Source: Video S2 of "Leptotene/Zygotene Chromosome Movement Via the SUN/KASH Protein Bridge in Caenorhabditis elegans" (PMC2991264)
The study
The authors film the germline of living adult hermaphrodites, immobilised with levamisole, and follow SUN-1, an inner nuclear envelope protein involved in attaching chromosome ends to the envelope. They compare a reference strain with meiotic mutants.

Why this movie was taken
It is the reference recording. A functional SUN-1::GFP transgene replaces the missing endogenous protein (sun-1(ok1282) deletion background), with no other mutation and no irradiation. The nuclei are in the transition zone of the gonad (leptotene/zygotene). The only marker is SUN-1::GFP, shown in grey; earlier work found that it forms small foci and larger patches at this stage. DNA is not shown. The three panels side by side are enlargements of three independent nuclei; neighbouring nuclei may be partly visible. Images are maximum projections of optical sections 1 µm apart. The methods give one stack every 5 s for 15 min, but this file has 90 frames and no clock, so its exact timing is uncertain. Scale bar (first panel) 2 µm.

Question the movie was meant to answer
How do the number, position and appearance of the SUN-1::GFP signals in each nucleus behave over time?

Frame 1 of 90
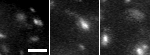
In each of these early meiotic nuclei, SUN-1 is already concentrated at a few sites rather than spread evenly through the inner nuclear envelope, the arrangement expected in leptotene/zygotene, when chromosomes look for their homologous partners. From other work, SUN-1 binds the KASH protein ZYG-12 in the outer membrane, forming a bridge across the envelope. Inside, one end of each chromosome, its pairing centre, couples to the bridge through zinc-finger proteins (HIM-8 and the ZIMs); outside, dynein and microtubules can pull on it. With six chromosome pairs, up to twelve ends could be attached, so a large patch probably gathers several of them, although DNA is unlabelled here.

The first nucleus shows a bright, lobed patch beside smaller or fainter foci. In the second, SUN-1 is mostly in one elongated patch, over 1 µm long with a faint tail, plus a small separate focus. The third panel has two strong accumulations far apart, one of them lobed, and a broad dim one; some may belong to neighbouring nuclei. Diffuse signals could be loose clusters or lie out of focus, and projection can overlay foci at different depths.

One frame cannot show movement. The recording will test whether these sites travel, merge and separate, or stay fixed.

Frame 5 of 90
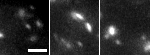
SUN-1 sites are mobile within the envelope, joining and splitting within a few frames (about 20 s in all if stacks are 5 s apart). In the second nucleus the patch stretches along the envelope into a streak of over 2 µm, then resolves into two bright patches with a gap, supporting the idea that a large patch gathers several attachments. At first the patch and the small focus below it shift together by about 0.5 µm, probably whole-nucleus movement, but during the stretch and split that focus stays within about 0.1 µm, so drift cannot explain the split.

In the first nucleus the lobed patch and the lower focus seem to come together briefly, then separate foci reappear, while the uppermost focus stays nearly in place. In the third, the broad dim signal spreads across the nucleus by frame 4, then a bright compact patch with small satellites appears at its edge as a patch beside it disappears. The cloud could be a cluster coming into the sampled depth or gathering, or the neighbouring patch may have run in about 1.5 µm.

Dynein pulling through ZYG-12 probably moves these sites, bringing chromosome ends together to test partners, but neither motor nor chromosomes are visible, and overlap in projection could mimic some mergers.

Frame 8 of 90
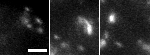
SUN-1 patches reversibly fuse and split. In the second nucleus the two patches rejoin: the upper one draws out toward the lower, they merge into a compact mass trailing a thin beaded thread, and the thread then broadens into an arc continuous with it. The thread probably marks SUN-1 strung along the envelope between attachments moving at different rates, which fits loosely held clusters rather than one rigid plaque.

In the third nucleus the bright patch barely moves at first, then shifts about 1.2 µm in a single frame, leaving its dim satellite and the focus below almost in place. The patch therefore moved independently of the nucleus, and pauses broken by abrupt runs suggest intermittent motor pulling, probably by dynein.

In the first nucleus a diffuse patch reverses direction and travels down to a nearly stationary focus. The lower focus vanishes as one appears beside the right-hand focus, through migration, splitting or a change in depth.

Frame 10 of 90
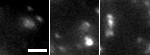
SUN-1 patches keep exchanging parts: one divides while others line up in a chain. In the second nucleus the arc breaks into a diffuse upper patch, a small intermediate piece and a bright mass. The bright mass then moves about 1.4 µm away over two frames, while the focus across the nucleus hardly shifts. The intermediate piece is no longer separate, and the mass ends compact and brighter, so it probably reeled in SUN-1-bound attachments that had been strung along the envelope, though some brightening could be a change in depth.

In the third nucleus the compact patch opens into a beaded streak, showing that it held several units. A bright patch climbs toward it from the edge of the field and meets the dim satellite in frame 9. By frame 10 a nearly continuous row has formed, but its lowest member is a dimmer piece, about as likely to be the satellite as the patch, and SUN-1 signal is back at the edge. The bright patch may therefore have approached and withdrawn, perhaps into a neighbouring nucleus. Opposed movements like these fit separate dynein pulls on individual attachments.

In the first nucleus the two right-hand foci merge for one frame, then only one stands apart. Its partner may have joined the diffuse patch, now broader, or changed depth.

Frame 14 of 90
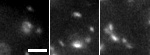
SUN-1 clusters now disperse: foci leave or are left behind by the larger patches. In the second nucleus the bright mass stays almost in place until frame 13, when a faint satellite shows at its side, then runs about 1.2 µm in one frame and becomes elongated. Two smaller foci now lie on the side it left, one close to where the satellite was, so attachments were probably shed, although arrival from another depth is possible. The upper patch had already condensed into a focus and moved about 1 µm away. The long-quiet focus also shifts about 0.7 µm here, so some whole-nucleus movement may contribute, but the differing directions mean it cannot explain everything.

In the third nucleus the beaded row tightens into a thin streak about 1.7 µm long, then pulls apart into an upper focus and a bright piece that heads toward a pair of foci. Force along the envelope, probably from dynein, fits this stretching and splitting.

In the first nucleus the right-hand focus holds still for three frames, then apparently jumps about 1.3 µm, while the diffuse patch becomes compact.

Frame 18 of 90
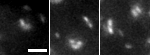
SUN-1 clusters regather, so the dispersal seen last time was reversible. In the second nucleus the bright mass runs back about 1.1 µm in one frame and takes in one of the foci it had apparently shed. The mass then loosens into a broad, dim patch, partly perhaps by changing depth, and resolves into a crescent of about three lobes, so it still holds several units. The upper focus meanwhile travels about 1 µm in unequal steps, the largest of about 0.6 µm at the end, and meets the other shed focus end to end. Both remain distinguishable, so this is contact, not proof of homolog pairing. The long-quiet focus takes no part and lies across the nucleus, near its former place.

In the third nucleus the upper focus and bright piece rejoin into a thin streak, then a shorter two-part rod. The nearby pair separates from about 0.8 to 1.6 µm. A lobed patch also arrives, possibly from a neighbouring nucleus.

In the first nucleus SUN-1 spreads into several pieces, then mostly collects into one V-shaped patch. Probably dynein keeps reshuffling attachments, allowing repeated partner tests.

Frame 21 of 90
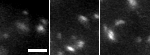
SUN-1 patches make brief contacts and then break them, while one newly joined body persists. In the second nucleus the crescent condenses into a bright bar plus a dimmer lobe, then the bar draws out within one frame into an arc of about 1.8 µm. The arc's far end reaches the neighbourhood of the small focus beside it. One frame later the arc has shrunk by about half and a faint focus is separate again, suggesting a failed capture or a touch without lasting linkage. The two foci that met end to end are now one short rod, which moves about 0.6 µm as a single body, consistent with a firmer association. In frame 21, however, the rod dims as a focus appears about 1.4 µm away, so one partner may have left, although this focus could also belong to a neighbouring nucleus.

In the third nucleus the rod's dimmer upper part peels away to about 1.6 µm as the bright part runs about 1 µm the opposite way and meets a fragment. Opposing dynein pulls probably underlie this and may test weak associations.

In the first nucleus the patch apparently sheds a focus, which joins the right-hand one.

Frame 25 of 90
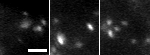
SUN-1 clusters come apart again while the rod formed by the meeting foci in the second nucleus stays in one piece, so associations differ in how long they last. In that nucleus the bright bar and dim lobe fuse into a V-shaped arc, then part: the bar condenses, then runs about 1.3 µm in one frame, while the lobe shifts only about 0.3 µm. One attachment group was probably pulled by dynein away from a weakly held neighbour. The rod travels about 1.2 µm as one body, stretching and then becoming compact. A second elongated focus comes within about 0.8 µm of it and withdraws toward the edge without joining. The rod therefore holds together under movement, but its two units are no longer resolved and its membership cannot be followed.

In the third nucleus the elongated mass opens into three foci beside the upper one, showing it held at least three resolvable units. All four then hardly move for a frame, so the dispersal pauses.

In the first nucleus the diffuse patch backs off, then approaches to about 1.3 µm from the right-hand focus without fusing, so approach alone does not ensure joining.

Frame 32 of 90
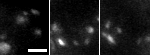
SUN-1 assemblies keep forming and breaking short-lived contacts, while the brightest patches reorganise almost in place. In the second nucleus the large bright patch stays within about 0.7 µm but alternates between streak, broad cloud and compact spot, so its attachments probably spread and regather locally, with depth changes adding to this. The dim lobe vanishes as a focus appears beside the rod across the nucleus. This focus comes to about 0.8 µm and two foci then lie farther off, while the rod itself loosens into a broad, dimmer patch. The patch and a focus touch in frame 31 and part again, as expected of repeated, unstable tests, and units could have been exchanged.

In the third nucleus the bright mass runs about 0.9 µm, then comes back about 0.5 µm, so direction is not fixed. It tightens into a rod, then stretches to about 1.7 µm as a small satellite of the upper focus disappears, perhaps handed over.

In the first nucleus the diffuse patch retreats toward the uppermost focus. The right-hand pair merges briefly, then separates. One partner disappears as a faint focus near the top brightens, possibly a fast run of about 1.8 µm, or a change in depth.

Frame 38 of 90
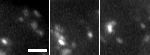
SUN-1 attachment sites gather in one nucleus while they scatter in another, so these nuclei reorganise independently. In the third nucleus the bright rod climbs about 1 µm to the upper focus and fuses with it into a compact mass. The small focus beside them moves in and touches the mass, then lies about 1.6 µm away, a contact that did not hold.

In the second nucleus the joined pair stretches over two frames into a thin streak about 1.6 µm long, then becomes a single compact spot again. Such recoil fits a linkage that yields to dynein pulling without breaking, although fast motion during one stack could also smear the signal, and part of the pair may have been lost. Across the nucleus, a thread briefly extends from the bright patch, which later meets the upper patch in a beaded chain.

In the first nucleus SUN-1 clusters near the top, then opens into about five foci, showing that the diffuse patch held several units. One approaches the right-hand focus to about 1 µm.

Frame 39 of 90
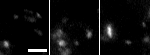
SUN-1 attachment sites move apart in all three nuclei, but the strongest cluster in the third stays joined and is only stretched. There the compact mass lengthens into a slightly bent rod of about 1.4 µm, and the shoulder at its upper side is no longer distinct, so its units were probably drawn into line by pulling along the envelope. The lower focus runs about 0.9 µm farther away, while the foci across the field barely shift, so this was its own movement.

In the first nucleus the patch that had approached the right-hand focus backs off, from about 1 to 1.6 µm, without joining. That focus hardly moves, and another travels about 0.5 µm outward, suggesting separate pulls, probably by dynein.

In the second nucleus the beaded chain loosens into a diffuse upper patch and a rounder spot, while the joined pair remains together. The background darkens in every panel, so the general dimming need not mean SUN-1 loss.

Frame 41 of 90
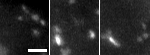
SUN-1 clusters slide along the envelope and partly divide, while the strongest one in the third nucleus holds together. There the bent rod barely lengthens (about 1.5 µm), slides about 0.4 µm, then about 0.6 µm more as it swings by some 30°, ending with a bright head and a thin tail. Its units were probably drawn into line by dynein pulling through ZYG-12. The lower focus vanishes as one appears about 1.4 µm away beside the far foci, probably a single run, though depth change is possible.

In the first nucleus the diffuse cluster resolves into lobes, then splits: a streak separates on one side, and a patch approaches to within 1 µm of a focus that had run about 0.8 µm and stopped.

In the second nucleus the upper patch resolves into two pieces, and the nearer one probably joins the bright mass. The joined pair remains one unresolved body. Background haze has returned, so brightness comparisons with frame 39 are unreliable.

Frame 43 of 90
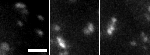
SUN-1 clusters loosen into their component units in two nuclei, while a near-contact in the first comes to nothing. In the third nucleus the rod bends and stretches into a dimmer, hooked streak, then becomes a chain of at least three foci about 1.8 µm long. The end that had trailed lowest has cleared that site, and the chain now lies at a steep angle to the old rod. Its units were probably pulled separately by dynein but remain linked. Opposite them, one focus runs about 0.8 µm away as another moves as far and meets its neighbour.

In the second nucleus the bright mass draws out into a two-part bar and leaves the upper patch, which stays put. The joined pair opens into two touching lobes about 0.5 µm apart, so its link may be looser than it seemed, unless it merely tilted.

In the first nucleus the patch that approached the right-hand focus disappears as the upper cluster brightens, probably a retreat of 1 µm or more, so again proximity did not secure a link.

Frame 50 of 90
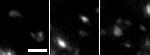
SUN-1 attachments swap partners: the body that had stayed in one piece since its two foci met in the second nucleus comes apart, as foci elsewhere meet. It resolves into a streak beside a diffuse patch in frame 44, closes into one body again in frames 45 and 46, draws out into a hook, then parts; the streak shortens into a compact bar about 1.5 µm from the patch, which barely moves. A simple tilt cannot explain this gap, so the association was long-lived but reversible, and because other foci had touched it meanwhile, the parting units need not be the original two. Opposite them, the upper patch merges with the bright mass, which then runs about 0.8 µm in one frame without leaving it behind.

In the first nucleus a focus travels about 1.8 µm, in steps of similar direction, toward the stationary right-hand focus and joins a V-shaped cluster, an approach that ends in contact. A beaded string from the upper cluster had withdrawn after one frame.

In the third nucleus the chain gathers, swings, then divides into a rounded mass and two faint foci, probably pulled apart by dynein. Frame 50's darker background makes fading unreliable.

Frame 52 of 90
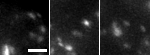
SUN-1 attachment sites exchange neighbours again: the first nucleus's V-shaped cluster opens, while in the third a focus rejoins the mass. In the first nucleus, the two right-hand foci of the cluster separate from about 0.5 to 1 µm, so the contact seen in frame 50 was brief. Its upper patch apparently runs about 1.6 µm in one frame, then slows and ends about 0.8 µm from a small, almost stationary focus. Dynein probably drives this burst, although one patch leaving the sampled depth as another enters could look similar.

In the second nucleus, the bright mass first sprouts thin trailing prongs, then moves ahead and leaves two beads strung behind it, again showing several linked units. The formerly joined bar and patch stay about 1.5 µm apart; the patch slides about 0.7 µm over two steps, so their separation persists.

In the third nucleus, one faint focus merges into the rounded mass while its neighbour stays apart, so the dispersal was only partly reversed.

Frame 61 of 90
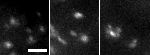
SUN-1 attachment sites gather in the third nucleus while partners part in the other two. In the third, the lobed mass rounds up, opens, then runs about 1 µm in one frame, keeping about the same distance (1.4 to 1.5 µm) from the quiet upper focus. That focus then moves about 0.6 µm to the mass itself, and by frame 61 it forms one tip of a U of several lobes, touching but still distinguishable. Opposite, the right-hand focus shifts back and forth, then brightens as the lower one disappears, and a two-lobed patch ends between their sites, so the two probably joined. Most visible SUN-1 is now in two assemblies, though depth changes may hide some foci.

In the second nucleus, the bright mass leaves its beads behind, touches the nearly stationary diffuse patch, then slides past to about 1.3 µm, another failed contact. The bar elongates, runs about 1.1 µm in one frame, then pauses and rounds up, as expected of intermittent pulling, probably by dynein.

In the first nucleus, the upper patch nears and briefly touches the small focus, then apparently retreats about 1.5 µm within two frames. The small focus stays put, so this was not nuclear drift.

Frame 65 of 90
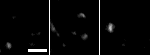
SUN-1 gathering in the third nucleus proves incomplete. Within one frame, the U-shaped assembly condenses into a rod and leaves behind the dim focus that had formed its tip, which stays where it was, about 1 µm away, and soon shows two lobes. The two had touched without merging. The rod then hardly moves, while the opposite patch parts into two foci up to 0.9 µm apart and rejoins by frame 64. The rod is probably in a lull between dynein pulls, since the other pair keeps moving.

In the second nucleus, the brightest assembly stays nearly in place before bending into an arc. The two foci below it remain about 1.2 to 1.4 µm apart, another pause. A long streak at the edge, perhaps a neighbour's, breaks in two.

In the first nucleus, two right-hand foci briefly form a vertical streak and separate. The lower of them then closes on another focus, from about 1.3 to 0.7 µm over two frames, without fusing. Frame 65's clipped background makes missing faint foci no evidence of SUN-1 loss.

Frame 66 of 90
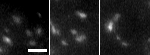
SUN-1 attachment sites shift locally over this single step, without a clear merger. In the third nucleus the bright rod stays almost in place, so its lull continues, while the opposite pair lies as two foci about 0.9 µm apart. With the dim focus visible again above the rod, the assemblies trace an arc, as expected if they lie along one side of the envelope.

In the first nucleus the two right-hand foci open from about 0.6 to 1.1 µm, so their close approach also failed to hold, and the bright patch moves about 0.6 µm. In the second, the arc straightens into a bar in place. The lower patch spreads into a lobed shape and shifts about 0.4 µm toward its neighbour, ending their pause without contact.

These unequal shifts again suggest separate pulls, probably by dynein. The background has returned, so reappearing faint foci, including the first nucleus's uppermost one, were probably hidden rather than newly formed.

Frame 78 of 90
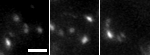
SUN-1 attachment sites now form a longer-lived contact in the first nucleus, while the second loses a near-contact. In the first, the lower focus climbs about 0.8 µm by frame 70 and meets its neighbour. They remain a touching, two-lobed pair through frame 78, turning and shifting together while the right-hand focus stays apart. They outlast several earlier contacts, but this does not show homolog pairing. The upper patch descends about 0.8 µm, retreats about 1.5 µm within two frames, then returns partway, probably under opposing dynein pulls.

In the second nucleus, the lower patch nears the almost stationary small focus (about 0.8 µm), then leaves and ends about 1.7 µm away. A diffuse focus beside the bright bar draws out into a faint thread without joining it.

In the third nucleus, the rod's lull gives way to a slow slide of about 0.8 µm, not a burst. Its companion splits, swings over it and re-forms. The opposite pair briefly closes into a crescent with the rod, then separates again.

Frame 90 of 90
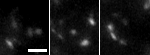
SUN-1 attachment sites keep regrouping to the end, so the search shows no sign of settling. In the third nucleus the rod takes in part of its companion, then runs about 0.8 µm toward two faint foci and apparently absorbs one. By frame 90 it opens into two beads about 1 µm apart, nearly in line with the lower focus. Its units were probably drawn together and then pulled apart by dynein.

In the first nucleus the joined pair closes into one patch as it runs about 0.9 µm, then divides into unequal pieces about 1 µm apart in frames 86 and 87, and draws together again by frame 88. The right-hand focus meanwhile moves about 0.7 µm toward it, to about 0.9 µm. This contact, too, yields and re-forms. The usually quiet uppermost focus travels about 1.5 µm toward the upper patch and is lost in a dim streak: still sites can be mobilised.

In the second nucleus the bright bar broadens, approaches its nearly stationary lower neighbour (about 2.3 to 1.8 µm), then retreats. Persistent patches thus coexist with changing membership, though SUN-1 alone cannot show homolog pairing.

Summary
SUN-1 forms the inner half of a bridge across the nuclear envelope. From other work, chromosome pairing centres attach to it inside, and ZYG-12 links it to dynein and microtubules outside (PMC6823321). In these early meiotic nuclei, SUN-1 stays in mobile foci and patches throughout the recording (about 7.5 min if stacks are 5 s apart, the basis of the times below).

Patches stretch and split by frames 1-10 (first 45 s), then scatter and regather by frame 18 (about 1.4 min). In the second nucleus, two foci meet at frame 18 and form one body that travels, stretches and brushes other foci; it opens into touching lobes by frame 43 (3.5 min), parts and rejoins in frames 44-47, and is apart from frame 48 (3.9 min). In the third nucleus, units fuse by frame 38 (3.1 min), open into a chain by frame 43, come into contact again by frame 61 (5 min) and are beads again at frame 90. The first nucleus repeatedly forms contacts that fail, including a longer-lived one from frame 70 that divides in frames 86-87 and re-forms.

Dynein probably drives this reshuffling, which would let chromosome ends test partners: its knockdown reduces SUN-1 movement (PMC3649994).

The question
The movie answers this partly: clearly for position and appearance, less so for number. SUN-1 signals move along the envelope, typically about 0.2 µm between frames, with occasional runs of about 1 µm or more (7-8, 13-14, 24-25), and they often reverse. In the same paper's recording of SUN-1(G311V), foci hold nearly fixed positions, so this movement is not made by the imaging. Signals change between compact spots, streaks, beaded chains and lobed patches (frames 18, 52, 90).

The resolvable number rises and falls, roughly between two and six per panel, as patches fuse and divide (frames 5-10, 38-43, 50-52), without a steady trend. Large patches persist while their apparent membership changes. Changes of depth, overlap in projection, neighbouring nuclei and the dark backgrounds of frames 39, 50 and 65 prevent exact counts and certain tracking.

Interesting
First, contacts differ greatly in lifetime: most fail within a few frames, but the body formed at frame 18 in the second nucleus stayed in one piece for about 25, even recoiling after stretching near frame 37. Adhesion between chromosome ends, perhaps early synapsis, could explain this. I am fairly sure that one body persisted, but less sure that its two members stayed the same, because other foci came close (frames 22-24) or touched it (frame 31). Filming SUN-1 with labelled HIM-8 or SYP proteins, and in a synapsis mutant, would test it.

Second, some foci stay nearly still while neighbours run, then move themselves, such as the first nucleus's uppermost focus, which travels about 1.5 µm near the end. Motor engagement may be intermittent. The difference in mobility is fairly certain, its cause is not. Faster three-dimensional tracking with labelled dynein, and partial dynein depletion, could distinguish motor engagement from anchoring.

Third, patches draw out into beaded threads (frames 7, 43, 52), suggesting that attachments are physically linked under tension. Confidence is moderate, because motion during a stack could smear signals. Faster imaging with labelled pairing centres, or laser cutting of a thread to look for recoil, would test this.

